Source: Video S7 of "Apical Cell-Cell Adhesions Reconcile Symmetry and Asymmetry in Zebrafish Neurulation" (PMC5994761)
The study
The zebrafish neural tube first forms as a solid rod of neuroepithelial cells, with left and right halves meeting at the midline; a lumen opens later. The authors use fixed and live imaging, mutants and drugs to ask how proteins at the apical (midline-facing) ends of the cells control adhesion between neighbours and across the midline.

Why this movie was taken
To follow two adhesion-related proteins live in one embryo at the rod stage. It shows rhombomeres 5 and 6 of the hindbrain between the 14- and 16-somite stages. The embryo is double transgenic, with heat-shock-promoter transgenes and no mutation or drug mentioned. Green is N-cadherin-GFP (wild-type form), a cell adhesion protein on cell membranes; red is ZO-1-mCherry, a tight-junction protein; overlap looks yellow. Single merged panel, about 52 x 52 µm. The printed clock (min:s) runs from 00:00 to 63:30, about 30 s per frame; the legend says 1-min intervals. The viewing direction is not stated.

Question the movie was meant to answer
How are N-cadherin and ZO-1 arranged around the midline, and does their arrangement change during this period?

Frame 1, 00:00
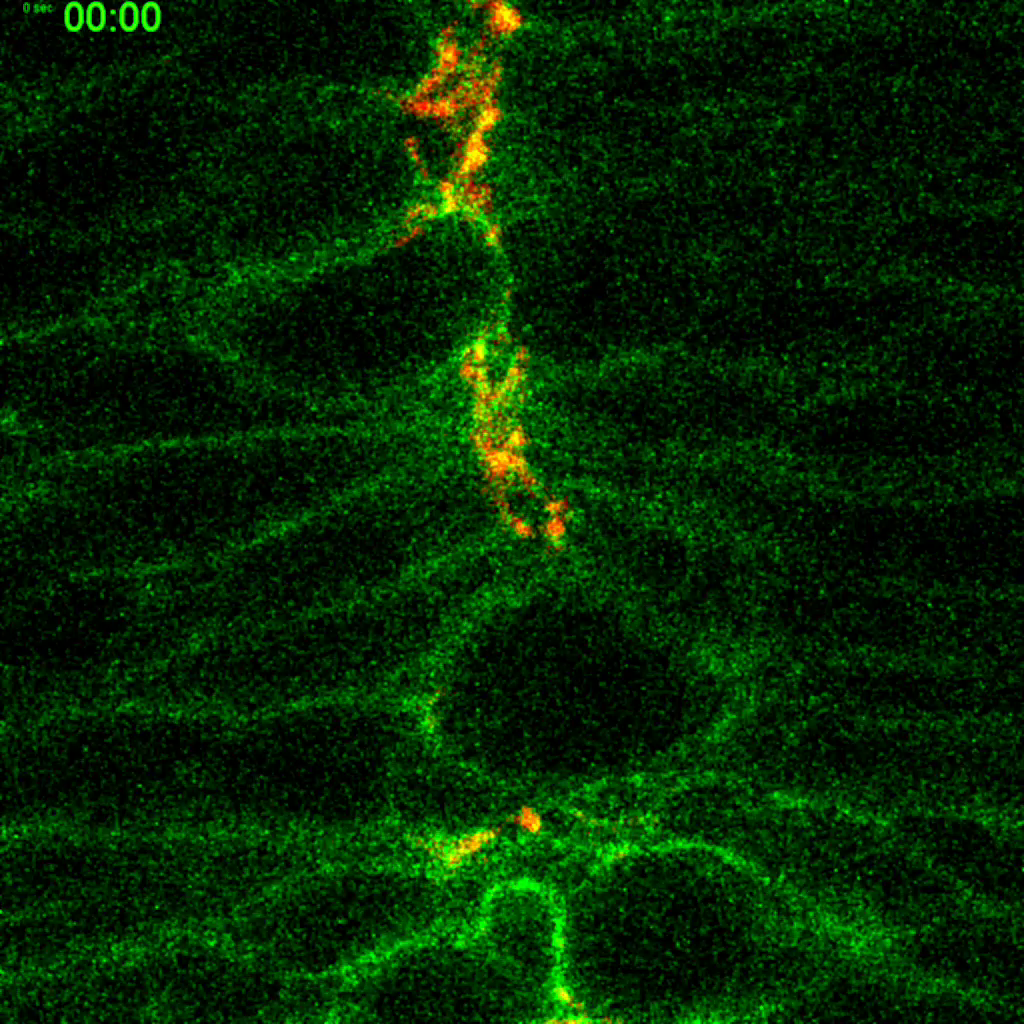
The hindbrain neuroepithelium is still a solid rod: elongated cells from the left and right send their inner ends to a shared midline, with no open lumen evident. N-cadherin binds neighbouring cells together through matching molecules on facing membranes, and ZO-1 is a scaffold that links junction proteins to actin. In mature epithelia, both concentrate in belts around each cell's apical end. Here the belts must be assembled where two halves of a tissue are also stuck to each other, before they separate around a lumen. The movie asks how the two proteins are arranged during that assembly.

Polarity is already under way. N-cadherin faintly outlines the long lateral membranes, whereas ZO-1 is almost confined to the midline, where it overlaps enriched N-cadherin in clumps, short strands and a few partial loops, probably pieces of apical rings not yet joined into a regular lattice. This seam is discontinuous. A large rounded cell about 15 µm across straddles the midline, outlined by N-cadherin with almost no ZO-1; it is probably in or near mitosis, since neural progenitors round up and divide at the midline at this stage, but no chromosome marker confirms this. Its dark interior is unlabelled cytoplasm, not a cavity.

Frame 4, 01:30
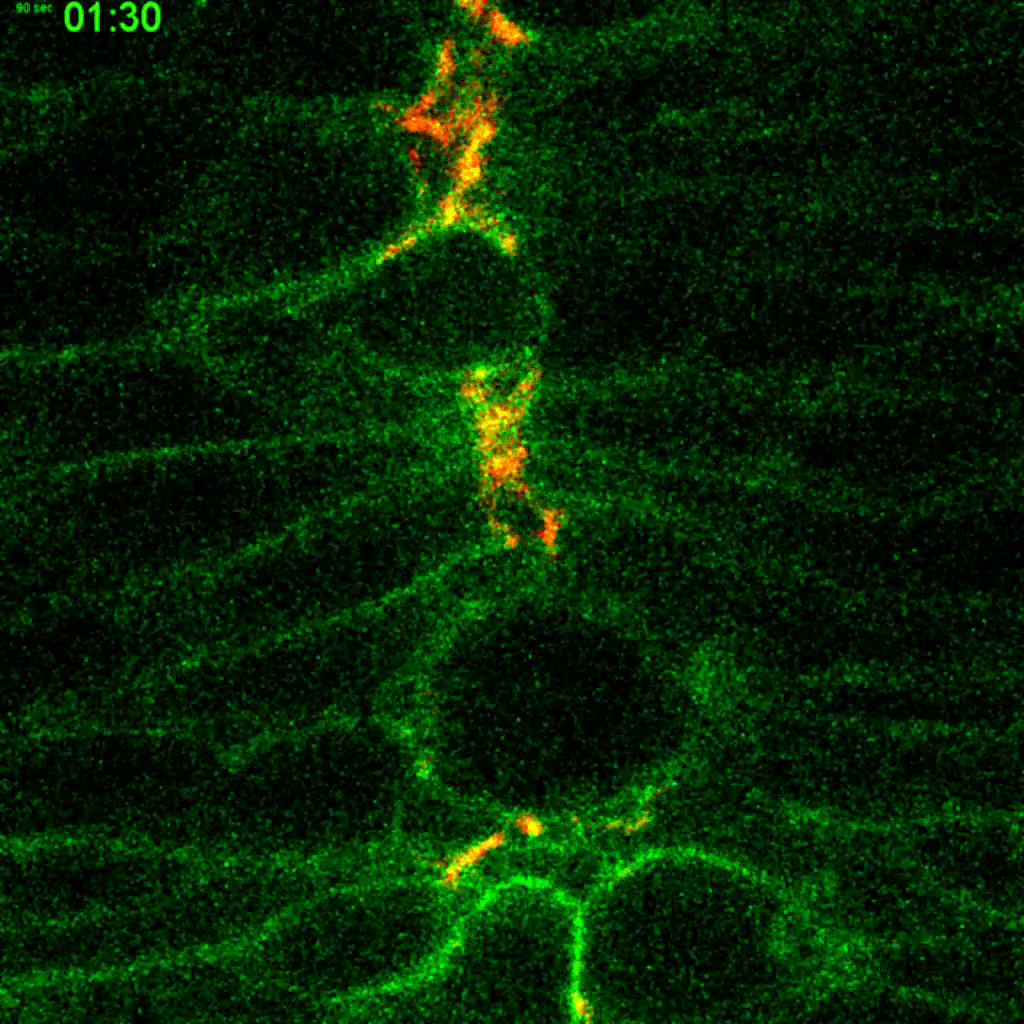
The midline junctions keep their overall pattern while the cells around them change shape within 90 seconds. Between the two main clusters, a cell's inner end swells and rounds, bulging about 2 µm farther across the midline, and the clusters on either side of it move slightly apart. It may be starting to round for mitosis, though tissue drifting through the focal plane could contribute. Junction material holds on at its shoulders, where N-cadherin and ZO-1 now share a clearer strand along its upper border, so the junctions appear to bend with the cell rather than disperse.

Below the large round cell, which has not divided, a diffuse patch containing both proteins becomes a straight strand about 3–4 µm long. Actomyosin tension could pull it straight, but so could a change in viewing angle. Farther along, a narrow cell end broadens against its neighbour. Their shared border is rich in N-cadherin but has ZO-1 mainly at one end, showing that N-cadherin can line a contact without ZO-1 accumulating along it.

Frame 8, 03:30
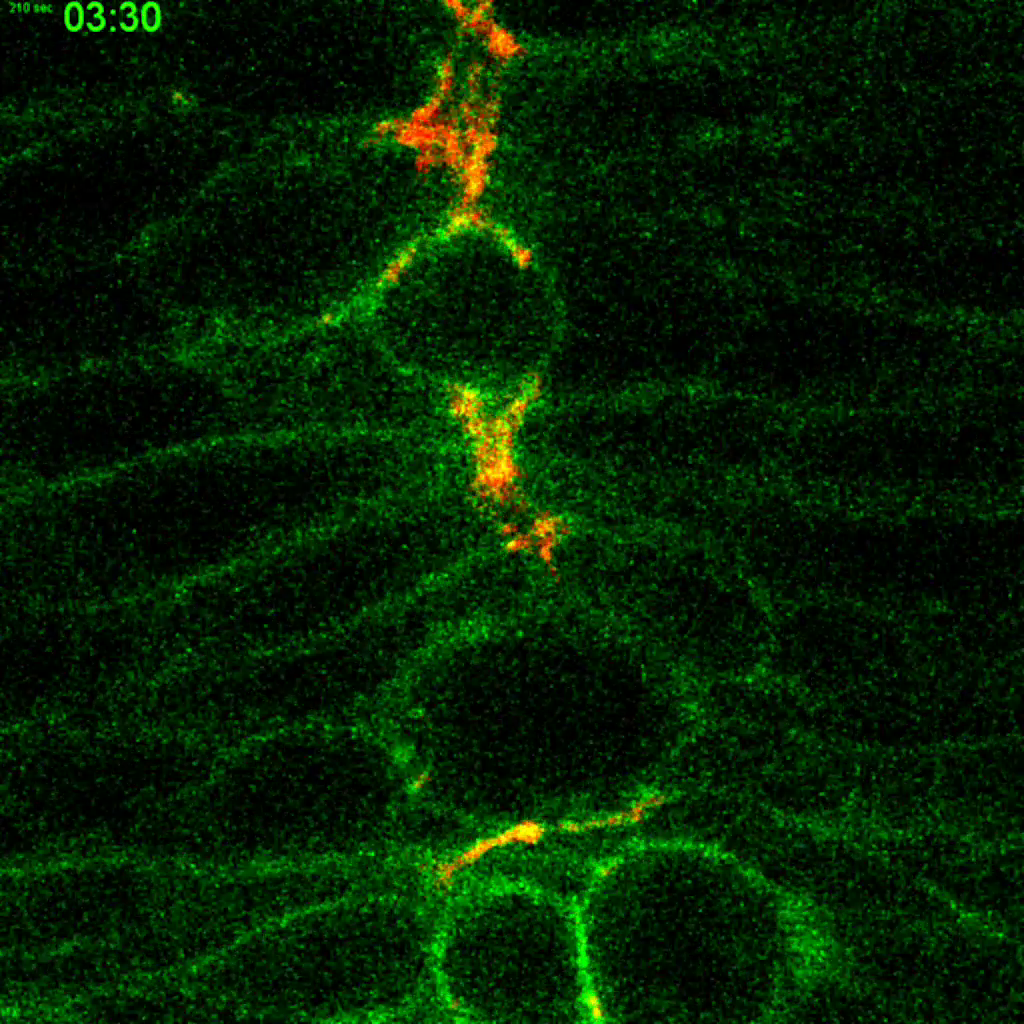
Cells at the midline continue to round up, and their junctions stay attached as they do. The inner end of the cell between the two main clusters, which tapered toward one side, becomes a nearly circular body about 9 µm across by 02:30. This strengthens the case for mitotic rounding, probably driven by cortical actomyosin tension and internal pressure, although a shift in focal plane could also reveal a rounder profile. N-cadherin and ZO-1 still arch over its upper shoulders and fork beneath it, so remodelling here does not require dismantling the apical junctions. The narrow cell at the far end also rounds against its neighbour.

Beneath the large round cell, which is still undivided, the separate strand and spot merge, and a thinner piece nearly extends them into an 11 µm line. Junction fragments may be joining, or tilting into view. Meanwhile, a small loop at the end of the middle cluster collapses into a clump, possibly an apical ring constricting.

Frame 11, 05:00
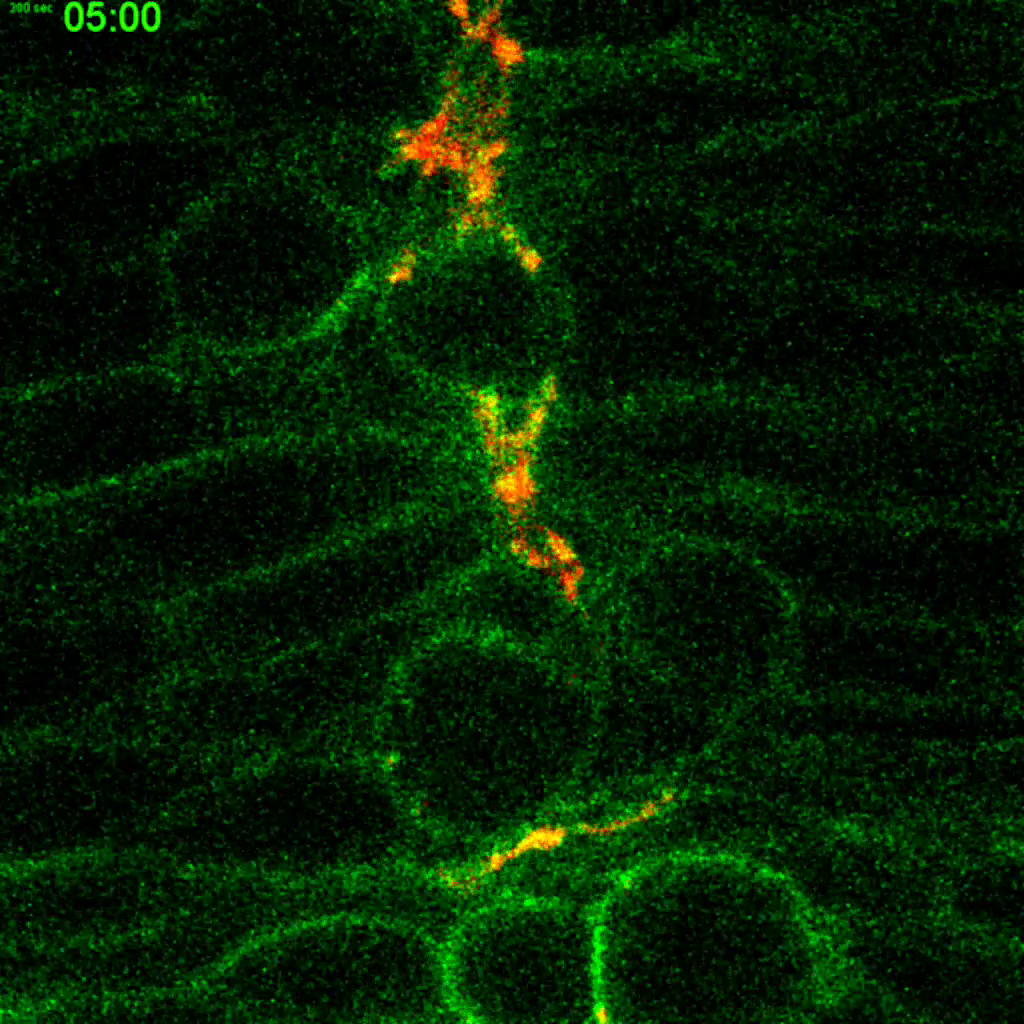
The large midline cell may be dividing across the midline, though its second half is not identified. It stretches slightly, from about 14 to 16 µm across between 01:30 and 04:30, as cells can in anaphase; by 05:00 a faint N-cadherin border closes off a roughly 10 µm round profile on one side. The body now facing it on the opposite side is not simply the other half. Its curved outer edge was already visible beyond the still-single oval from 03:30 and has stayed in place, so it is either a neighbour rounding up or a lobe of the same cell at another depth. Such an abrupt border, within 30 seconds, could also be a neighbour coming into focus.

The new border lies nearly in line with the midline cluster, whose tip extends toward it with sparse ZO-1 specks. In other zebrafish work, N-cadherin concentrates in the cleavage furrow as neural cells finish dividing at the midline (PMC7774892); this border is still poor in both proteins, which does not strengthen the case.

The long strand beneath persists, fraying at one end. Around the upper rounded cell, the continuous arch has broken into separate shoulder patches, while a neighbour rounds beside it. The small loop has reopened, so its earlier collapse was probably fluctuation or tilt rather than lasting apical constriction.

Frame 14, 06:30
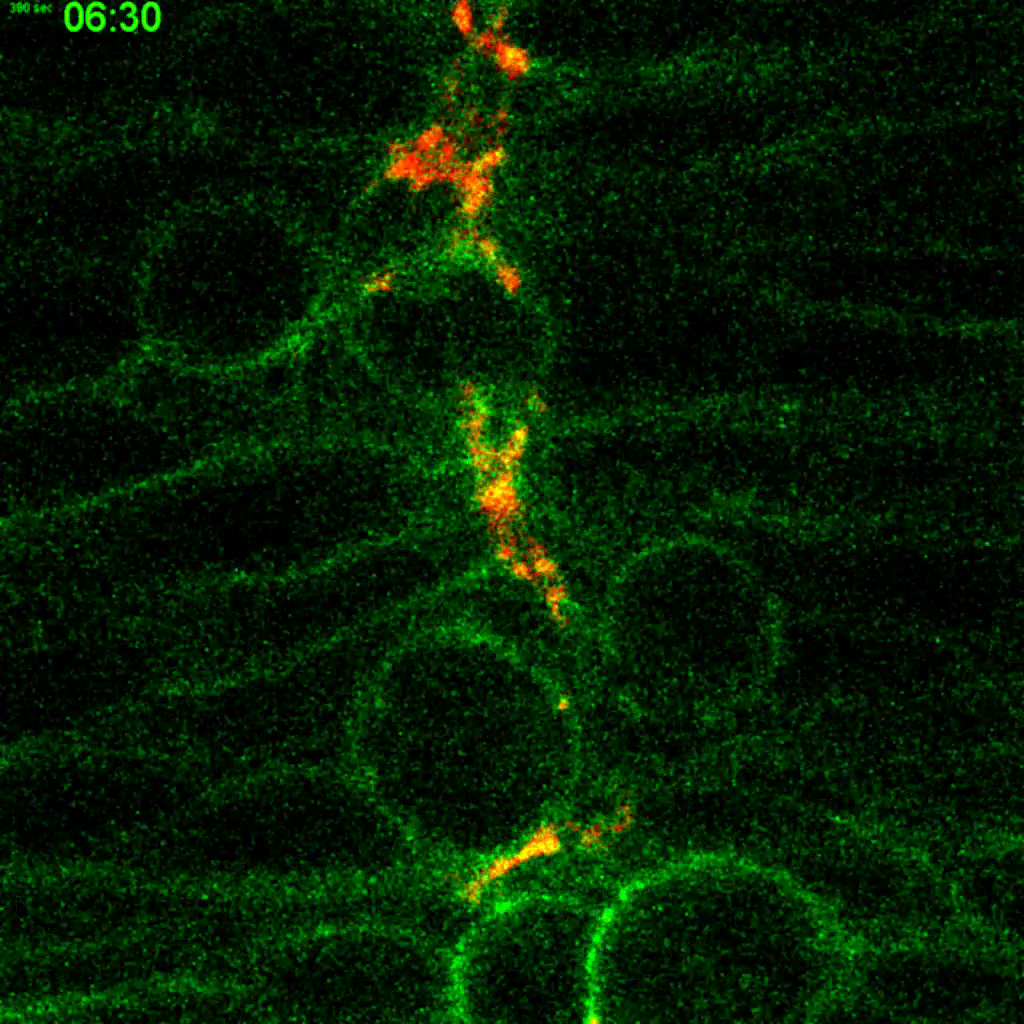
Two rounded cells now sit side by side across the midline, but whether they are sisters stays open. The one on the near side remains about 11 µm across; the far-side body, broad and open-edged at 05:00, closes into a profile about 8.5 µm across by 06:00. Both keep separate N-cadherin outlines with a narrow gap between them. Cytokinesis of the large cell would fit, yet the far-side outline was already present while the large cell was single, so this body may be a neighbour that rounded independently, with any true sister out of the plane.

A junction spot appears on the larger cell, on the side facing the midline, and persists from 05:30. It contains both proteins and sits almost in line with the midline cluster's tip, so it may seed a new apical contact or, if the cell did divide, belong to the division remnant. The rest of that border remains junction-poor.

The strand beneath shortens steadily from about 12 to 9.5 µm, its thin arm breaking into beads as its thicker part persists. Contraction and tilt both remain possible. The clusters around the upper rounded cell keep their arrangement.

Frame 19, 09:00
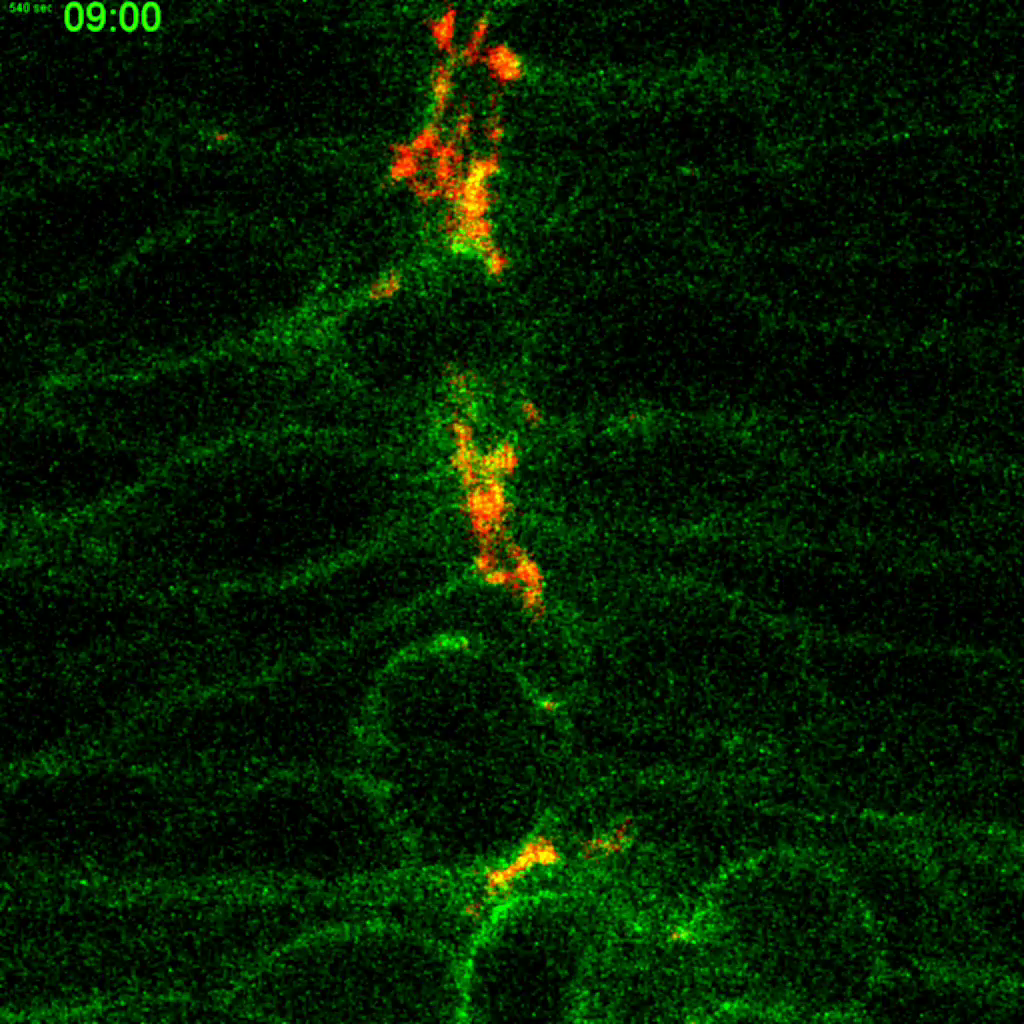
The big round cell at the far end most likely divides. Its shoulder dents at 07:30, the notch deepens at 08:00, and from 08:30 a spot containing N-cadherin and ZO-1 rides at the tip of the notch as it cuts inward; by 09:00 a smaller round profile bulges on the side away from the midline. This two-minute ingression looks like a cleavage furrow, although no chromosome marker confirms it. In other zebrafish neural divisions N-cadherin also gathers in the furrow (PMC7774892), so the spot probably marks where the daughters stay attached. The N-cadherin-rich border with the narrow neighbour becomes diffuse meanwhile.

Other rounded cells lose their round profiles together, probably because some are leaving mitosis and re-elongating, though a small shift in depth could contribute. The far-side body beside the larger round cell broadens and fades from 07:30, leaving faint, elongated borders, and the round neighbour near the upper cell also flattens. The larger round cell keeps its junction spot toward the midline, while N-cadherin thickens locally over its upper shoulder.

Midline junctions persist but rearrange: ZO-1 strands bridge the uppermost clusters more clearly, while the lower strand's thick part shortens and its arm detaches, with little change in total span. That favours fragmentation over simple contraction.

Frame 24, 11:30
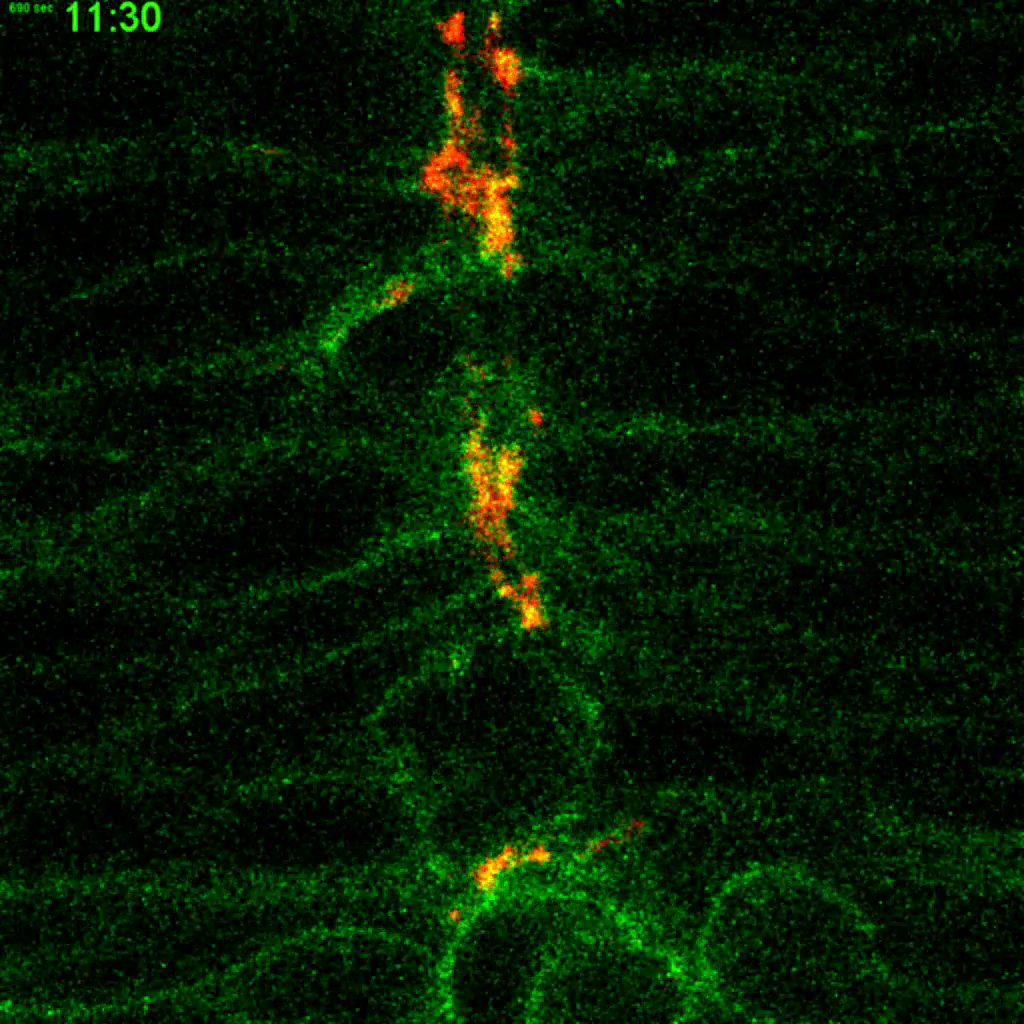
The far-end division appears to finish, leaving two daughters joined by an N-cadherin-rich contact. By 09:30 the furrow has cut through: a round outer daughter, about 9 µm across by 10:30, lies away from the midline, and a second round outline lies on the midline side of the furrow, pressed against the narrow cell. The narrow cell and this inner daughter share one smooth dome about 12 µm wide, and the curved N-cadherin border inside the dome, persisting to 11:30, is most likely where they meet, unless it is another cell overlapping in depth. The spot from the furrow tip stays at the contact between the daughters until about 11:00; its ZO-1 then fades while N-cadherin remains rich, so adhesion between the presumed sisters outlasts visible scaffold.

The lower strand now bends over the dome; its outer arm thins to a ZO-1-dominated trace. The larger round cell beneath the middle cluster loses its junction spot by 10:30, weakening the idea that it seeded a stable apical contact, though it may have left focus.

Beside the upper cell, a branched N-cadherin contact tightens into a smooth arc, with a persistent ZO-1 patch about 5 µm off the midline. The middle cluster's lower loop collapses again, while the upper paired strands endure: local remodelling within a stable seam.

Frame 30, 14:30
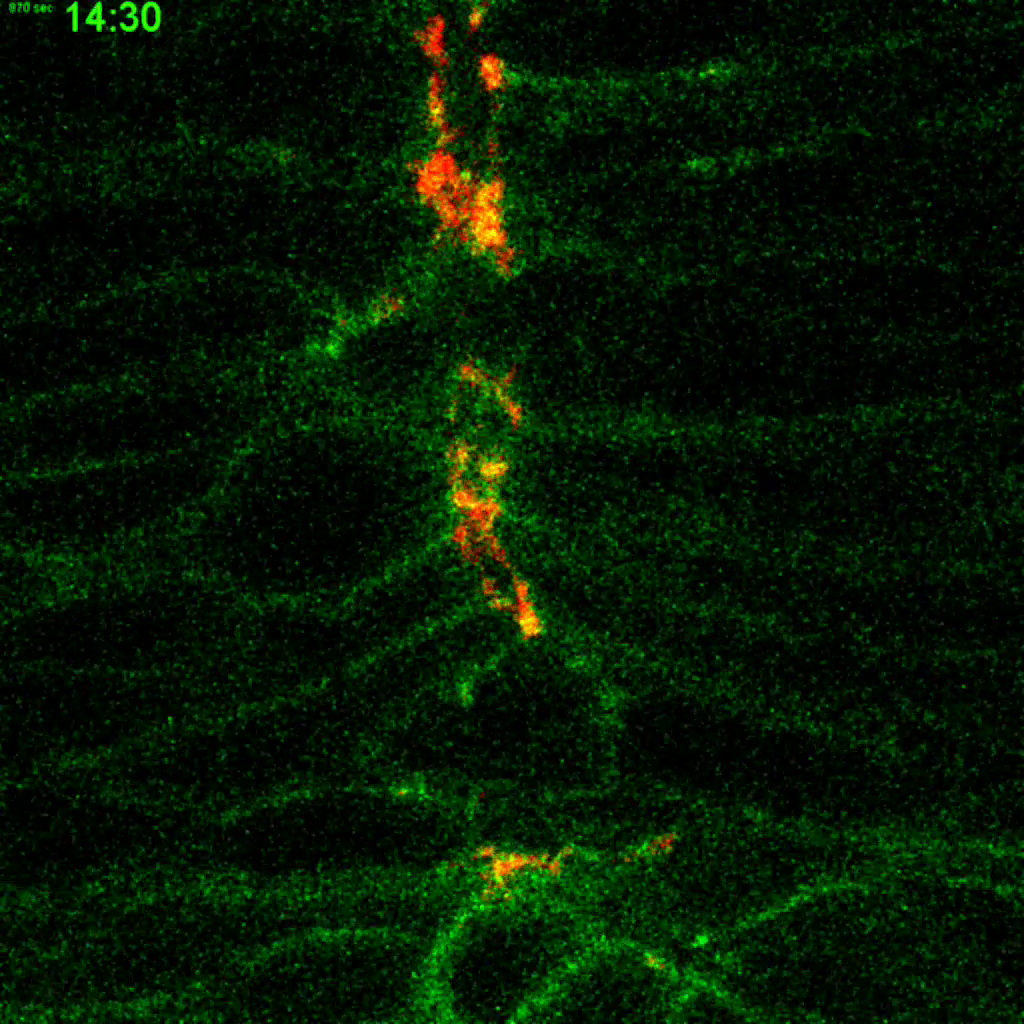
The midline junctions are resolving into loops, probably because apical rings from both sides are becoming more complete. The middle cluster's upper end holds only scattered specks until about 13:00. ZO-1-rich strands then join across its top and down one side, with N-cadherin fainter along the other, outlining a loop about 3 by 5 µm; below it, the compact cluster opens into smaller gaps and the lower loop reappears. New assembly, spreading of existing material or tilt into view could each explain this. These loops are too small and filled with haze to count as a lumen.

Cells nearby are relaxing from round shapes. The larger round cell beneath the cluster loses its closed outline, and the outer far-end daughter flattens into a long, slanting border, both consistent with re-elongation after mitosis. The border inside the dome persists and strengthens, favouring a real boundary between the narrow cell and the inner daughter.

The shoulder contact kinks again from 12:00, so its smooth arc was transient, yet its ZO-1 patch stays about 5 µm off the midline, dimmer by 14:30.

